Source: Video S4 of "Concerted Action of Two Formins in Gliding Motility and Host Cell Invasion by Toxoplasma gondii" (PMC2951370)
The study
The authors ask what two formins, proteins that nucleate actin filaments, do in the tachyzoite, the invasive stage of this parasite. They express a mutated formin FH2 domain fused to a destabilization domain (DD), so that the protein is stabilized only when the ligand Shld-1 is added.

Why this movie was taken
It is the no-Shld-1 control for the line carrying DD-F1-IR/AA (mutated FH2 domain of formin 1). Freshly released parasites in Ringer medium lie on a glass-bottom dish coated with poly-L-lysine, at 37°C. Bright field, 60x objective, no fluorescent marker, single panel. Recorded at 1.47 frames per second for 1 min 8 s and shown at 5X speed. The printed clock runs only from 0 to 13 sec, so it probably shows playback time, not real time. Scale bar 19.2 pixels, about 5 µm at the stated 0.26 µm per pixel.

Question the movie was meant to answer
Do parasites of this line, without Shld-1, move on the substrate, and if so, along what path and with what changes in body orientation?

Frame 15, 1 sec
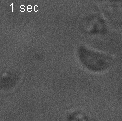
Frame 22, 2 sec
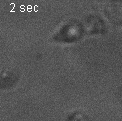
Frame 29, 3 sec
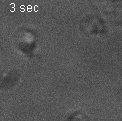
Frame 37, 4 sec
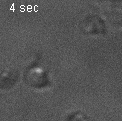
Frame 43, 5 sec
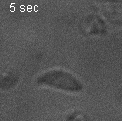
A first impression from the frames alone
The leading end stays in focus near the glass while the trailing end is the one that lifts and swings. Seen: in repeated cycles (for example frames 9-15, 20-23, 43-49, 51-56, 69-74) the front stays dark and sharp, while the rear blurs, becomes a refractile spot or streak and lands on the other side. The front usually keeps creeping forward during the swing. Established: the accounts cited in the notes describe the apical end lifting and contact ending as a posterior spot. My recollection is that later traction-force work argued for a discrete apical adhesion with spring-like body recoil, so this may support that view rather than be wholly new. Inference: an apical grip produces both traction and pivot. Bright field does not show contacts, and no marker proves that the same end leads before and after each swing.

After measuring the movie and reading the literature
Gliding parasite keeps its front down, swings rear
In nine out of nine swings of one Toxoplasma parasite gliding in a corkscrew fashion, the leading end stayed in focus while the trailing end rose out of focus, swung over and landed close to where the front had been; which end is the true front was not marked.

What this movie cannot show comes first: no marker identifies the apical end, no contact or force was imaged, and frames are 0.68 s apart. The claim below concerns one parasite.

A Toxoplasma tachyzoite from an uninduced control line glides helically: it slides in a short arc, rolls about its long axis, flips and starts again. The first reader said that in each flip the leading end stays near the glass while the trailing end lifts and swings. In nine of nine complete swings that is what the pixels show. In two lifted frames of each swing the leading end was dark and in focus and the trailing end brighter and blurred. Every swing turns the same way, by 69-136 degrees. Neighbouring cells do not move, so drift is excluded.

The front does not merely creep. It advances 5.5-9.4 um per swing, faster than in the preceding flat phase in eight of nine cycles; in the ninth it was slower. So the tip is not a fixed pivot. The trailing end lands 9-22 px from where the front had been, which would fit a patch of contact that the body passes over (inference). A single apical grip acting as motor and hinge is possible but untested.

One measurement goes against this reading. Over a whole swing, tip distances favour an exchange of ends in seven of nine swings. Frame-to-frame steps favour no exchange in nine of nine, read by hand, with two near ties. Exchange would also require alternate posterior-first gliding. I keep continuity as the better reading. The clockwise flat arcs match published apical-first helical gliding.

The source paper names and counts helical gliding (Figure 5G) but, in what I read, does not say which end lifts. The nearest account I opened, PMC3906025, says the apical end lifts, which this movie does not fit if the leading end is apical. PMC9181098 cites later work on front traction with basal contraction; that original, Pavlou 2020, was not available and may already describe the swing. I therefore count this as a new case of a known kind.

A lead remains in the induced movie S5: in one lift, one end stays nearly fixed while the other, apical by the same handedness rule, lifts and flips back. Whether formin 1 interference loses the front hold is untested. It needs an apical marker and interference reflection at high frame rate, with and without Shld-1.

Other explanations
1. End exchange at mid-swing: the trailing end lifts, then drops while the front rises. For: the pre-swing front is nearer the next trailing end than the next leading end in 8 of 9 swings, and summed tip distances favour exchange in 7 of 9. Against: frame-to-frame steps favour no exchange in 9 of 9 (two are near ties); it would need a focus exchange in every swing and alternate posterior-first gliding. Probability 0.09.
2. Textbook account, apical end lifts and flips back (PMC3906025), with this parasite leading posterior-first. For: no marker. Against: handedness and starting side fit apical-first helical gliding. Probability 0.06.
3. Contact at mid-body rather than the tip. For: the projected fixed point lies 63-84% forward and off axis. Against: the leading end never shows the bright defocused spot (18/18), though that does not locate contact. A mid-to-front contact is not excluded and is counted within the best explanation.
4. Flow, drift or focus change. Against: neighbouring cells stay put and in focus; all nine swings turn the same way. Probability below 0.02.

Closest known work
Nearest opened: PMC3906025 (passages), restating Hakansson 1999: clockwise arc with 180 deg roll, then 'lifts its apical end off the surface and flips back onto its left side'. Same cycle and handedness; here the leading end stays down and the trailing end lifts. That difference, with its measurements, is what is left as new, if leading means apical.
PMC9181098 (passages): citing Pavlou 2020 (ACS Nano), periodic contraction of the basal pole is required for efficient traction at the front in helical motility. Same idea of front traction. Pavlou is not in the open collection as searched and was not read; it may already describe the trailing-end swing.
PMC11631758 (passages): traction model for helical gliding starting on the left side; no statement found on which end lifts.
PMC5242020 (passages): helical speed and path length, discrete adhesion in Plasmodium; no end-by-end account found.
PMC3323635 (passages): Babesia helical gliding, apical end leading; no lift described.
PMC10412601 (passages): apical actin origin; no lift.
Hakansson 1999 not read (a check was a guessed id).

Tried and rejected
Automatic outlines fail in lifted frames because the raised end is bright, so ends were placed by hand. Nearest-tip matching across a whole swing favours exchange of ends; it was set aside, not refuted, because the frames between show a continuous dark tip.
Bright-spot detector elsewhere: S2 none; S1 two frames and S5 eight, barely above threshold (max 34 and 36 against 32); S3 eleven frames up to 49, not inspected. It misses the shallow S5 lift, so its silence does not exclude shallow lifts.
A bright end on a second cell at top right of S4 (frames 81-92) could not be assigned front or rear, so no second cell in this movie tests the claim.

